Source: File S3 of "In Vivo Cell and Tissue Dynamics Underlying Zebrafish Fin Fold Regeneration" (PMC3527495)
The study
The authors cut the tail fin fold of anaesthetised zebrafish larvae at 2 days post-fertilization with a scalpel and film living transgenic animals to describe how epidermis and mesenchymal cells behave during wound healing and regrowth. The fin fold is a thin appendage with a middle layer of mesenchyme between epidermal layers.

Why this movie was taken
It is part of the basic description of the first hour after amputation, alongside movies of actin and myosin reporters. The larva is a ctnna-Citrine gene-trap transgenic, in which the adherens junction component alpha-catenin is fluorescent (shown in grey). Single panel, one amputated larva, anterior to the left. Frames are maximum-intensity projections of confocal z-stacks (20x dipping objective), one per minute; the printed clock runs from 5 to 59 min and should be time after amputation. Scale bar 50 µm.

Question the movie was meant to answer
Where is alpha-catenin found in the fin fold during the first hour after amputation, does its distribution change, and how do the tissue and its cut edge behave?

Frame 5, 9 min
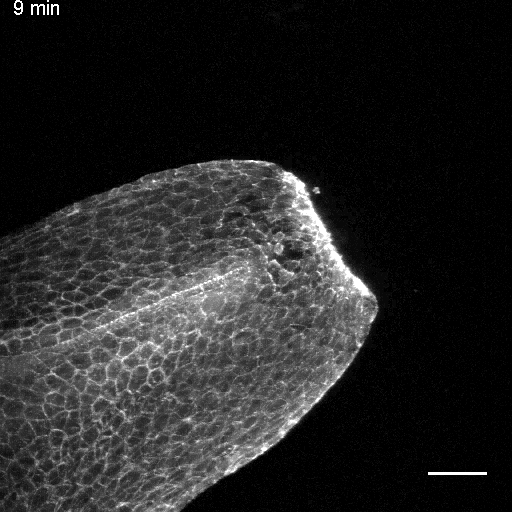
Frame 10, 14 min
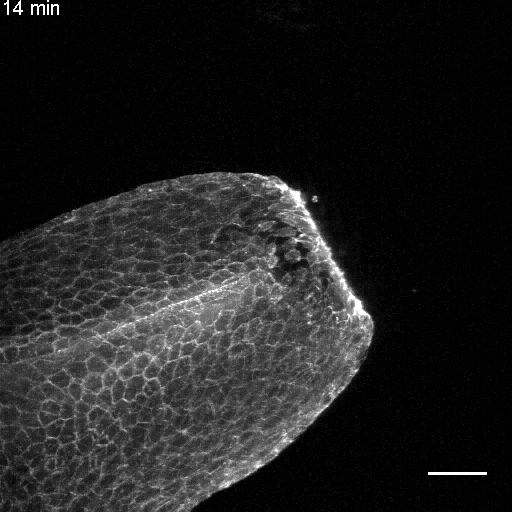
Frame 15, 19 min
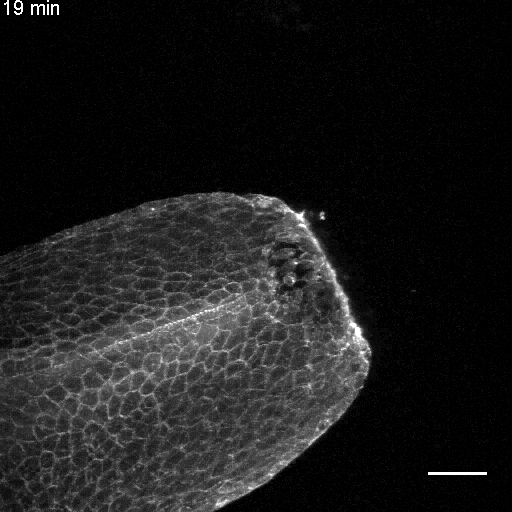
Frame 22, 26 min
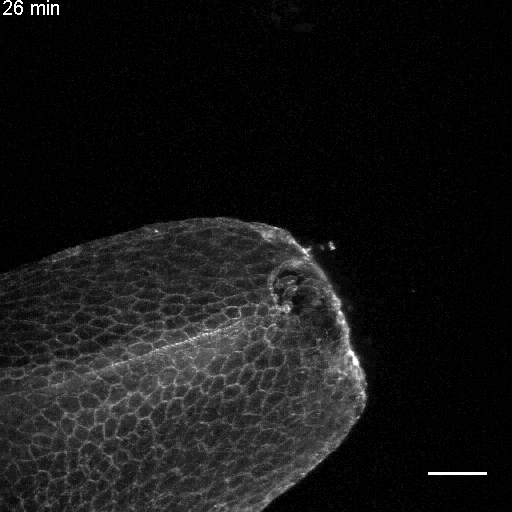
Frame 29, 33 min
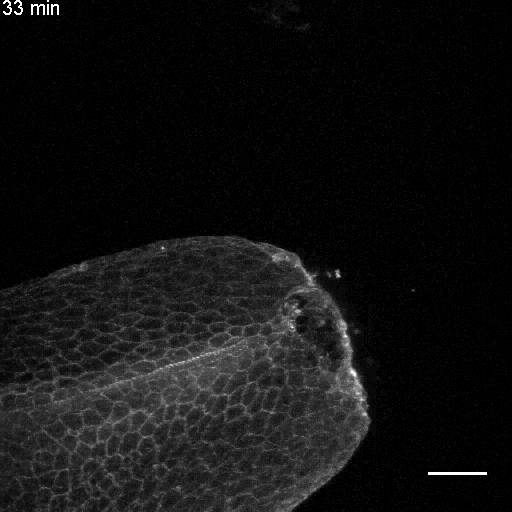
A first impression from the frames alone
A lasting pocket opens just behind the rim after the fast contraction, in an otherwise joined sheet. Seen: while the edge shortens, dark spaces open beside the midline end. They enlarge around partly separated cells, gain a smooth arc as a border, spread under the margin and shrink to a slit by 59 min, while cells farther in stay polygonal. Inference: the rim is compressed along its length, so buckling, delamination of one layer or a fluid blister is likelier than a stretch tear. The stiff midline end may concentrate strain there. Osmotic swelling or direct cutting damage remain possible, and the projection cannot tell a hole from a roofed cavity.

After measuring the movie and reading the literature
Skin behind a cut opens, then closes
Within about ten minutes of cutting a zebrafish larva's tail fin, skin cells just behind the contracting rim can round up with dark spaces between them, seen clearly in 2 of 3 filmed larvae, and the opening is only a slit or gone by about one hour.

What could not be tested comes first: there are no z-sections, dye, layer labels or osmotic changes, so layer, fluid and cause are inference.

The larval fin is covered by a two-layered epidermis. After a cut, superficial cells tighten a contractile cable while basal cells crawl toward the wound, helped by dilute bath water entering the tissue. The movie was made to show alpha-catenin at that margin.

The pocket is real. Tissue is intact at 5 min. From 7-8 min dark spaces open behind the rim around single cells that round up. Their area rises from 22 to 463 um2 at 14 min and falls unevenly to about 155 um2, still a slit at 59 min. Nearby windows in the same frames do not show it.

Tracking supports part of the first reader's mechanism. As spaces begin, the surrounding sheet shrinks to 0.78 along the edge and 0.89 across it, so a simple stretch tear is unlikely. But ventral tissue shrank to 0.72 in area and stayed joined, so compression is not sufficient, and the spaces grow further as area recovers.

Clear in 2 of 3 larvae. In the myosin movie, cells in a broad band behind the cable round up with clefts between them, and a slit crossed by strands closes by about an hour. It also opens at both corners, so the midline end is not a special site. The utrophin movie has no lasting pocket.

Do the same cells rejoin? Of 5 sharply ringed cells followed in the myosin movie, 2 are packed in the sheet by frame 20, 1 vanishes from view, 1 is ambiguous and 1 is still ringed; a stage or focus shift then breaks tracking. The sheet looks flush later, but individual return is not established.

I favour temporary loosening, probably of basal cells, under a continuous rim (about 45%). Buckling, cut damage with extrusion (documented in this wound) and, for the late slit, the unsealed cut face remain live.

The source text read does not describe the pocket, yet Fig. 2G and 2K show it unlabelled and Fig. 2L keeps a slit in a wound called closed. Files S5 and S6 skip the first hour. The nearest paper opened, PMC7721437, covers swelling and migration in the same wound; the passages read do not cover this opening. It is a modest new case within a well-studied response.

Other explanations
1. Buckling or folding of the compressed sheet, about 20%. For: area falls to 0.67 and a smooth arc forms. Against: gaps outline cells and peak while area recovers; ventral tissue compressed to 0.72 without opening. It may still be the trigger.
2. Scalpel damage with later extrusion, about 17%. For: debris outside the rim; cells with apoptotic features are extruded at this wound; one ringed S2 cell vanishes from view. Against: tissue looks intact at frame 1; 2 of 5 ringed S2 cells pack back. File S6 finds almost no active caspase, but only from 1 day after cutting.
3. The cut fin's open interior seen between its two faces before they meet, about 13%. For: authors describe opposite edges sealing a hole by 1 h; this could explain the late slit in both larvae. Against: early gaps lie between cells behind the rim.
4. Stretch tear, about 3%: net compression argues against it, but local pulling is not excluded and radial strands in S2 suggest late tension.
5. Bleaching, focus or display artefact, about 2%: same-frame windows do not change.
A special role of the stiff midline end is not supported as a rule: S2 also opens at both corners, though a mid-edge slit exists in both larvae.

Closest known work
Nearest opened: PMC7721437 (Kennard and Theriot 2020; passages). Same: larval fin wound, first minutes, basal migration, basal swelling of about 50%, contraction over 15-20 min. Different: the passages read describe no separated, rounded cells or pocket.
PMC4599225 (Niethammer 2015; read whole): purse string, sliding basal layer, water entry; summarises Gault 2014, which was not found or opened. No pocket.
PMC4962468 (Yoo 2016; passages): extrusion of cells at the larval fin wound edge and weaker junction coupling in fly discs. Same: cells leaving neighbours near a wound. Different: cells die and leave.
Abstracts only: PMC10656516 (fluid opening cell contacts), PMC11023313 (isotonic medium limits keratinocyte burn damage).
Left as new: the opening itself behind an intact rim, in net-compressed tissue, in 2 of 3 larvae. Its reversibility cell by cell is not established.

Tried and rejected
Whole-mask dark area: dominated by image-border cells. Distal-band gap index: rises with noise in the late main movie, flat to falling in S1; in S2 it starts at 2.08 at frame 1, before the clefts, so it does not time their onset, though its fall from 1.97 (f14) to 0.20 (f70) matches closure. Dense optical flow returned no output, replaced by template tracking. S2 chord after frame 4 and S2 ventral control are tracking failures, not used. The earlier wording that most rounded S2 cells rejoin was tested, not borne out as a count, and withdrawn. Ten literature searches found no such report; title and abstract search is weak for an incidental feature.

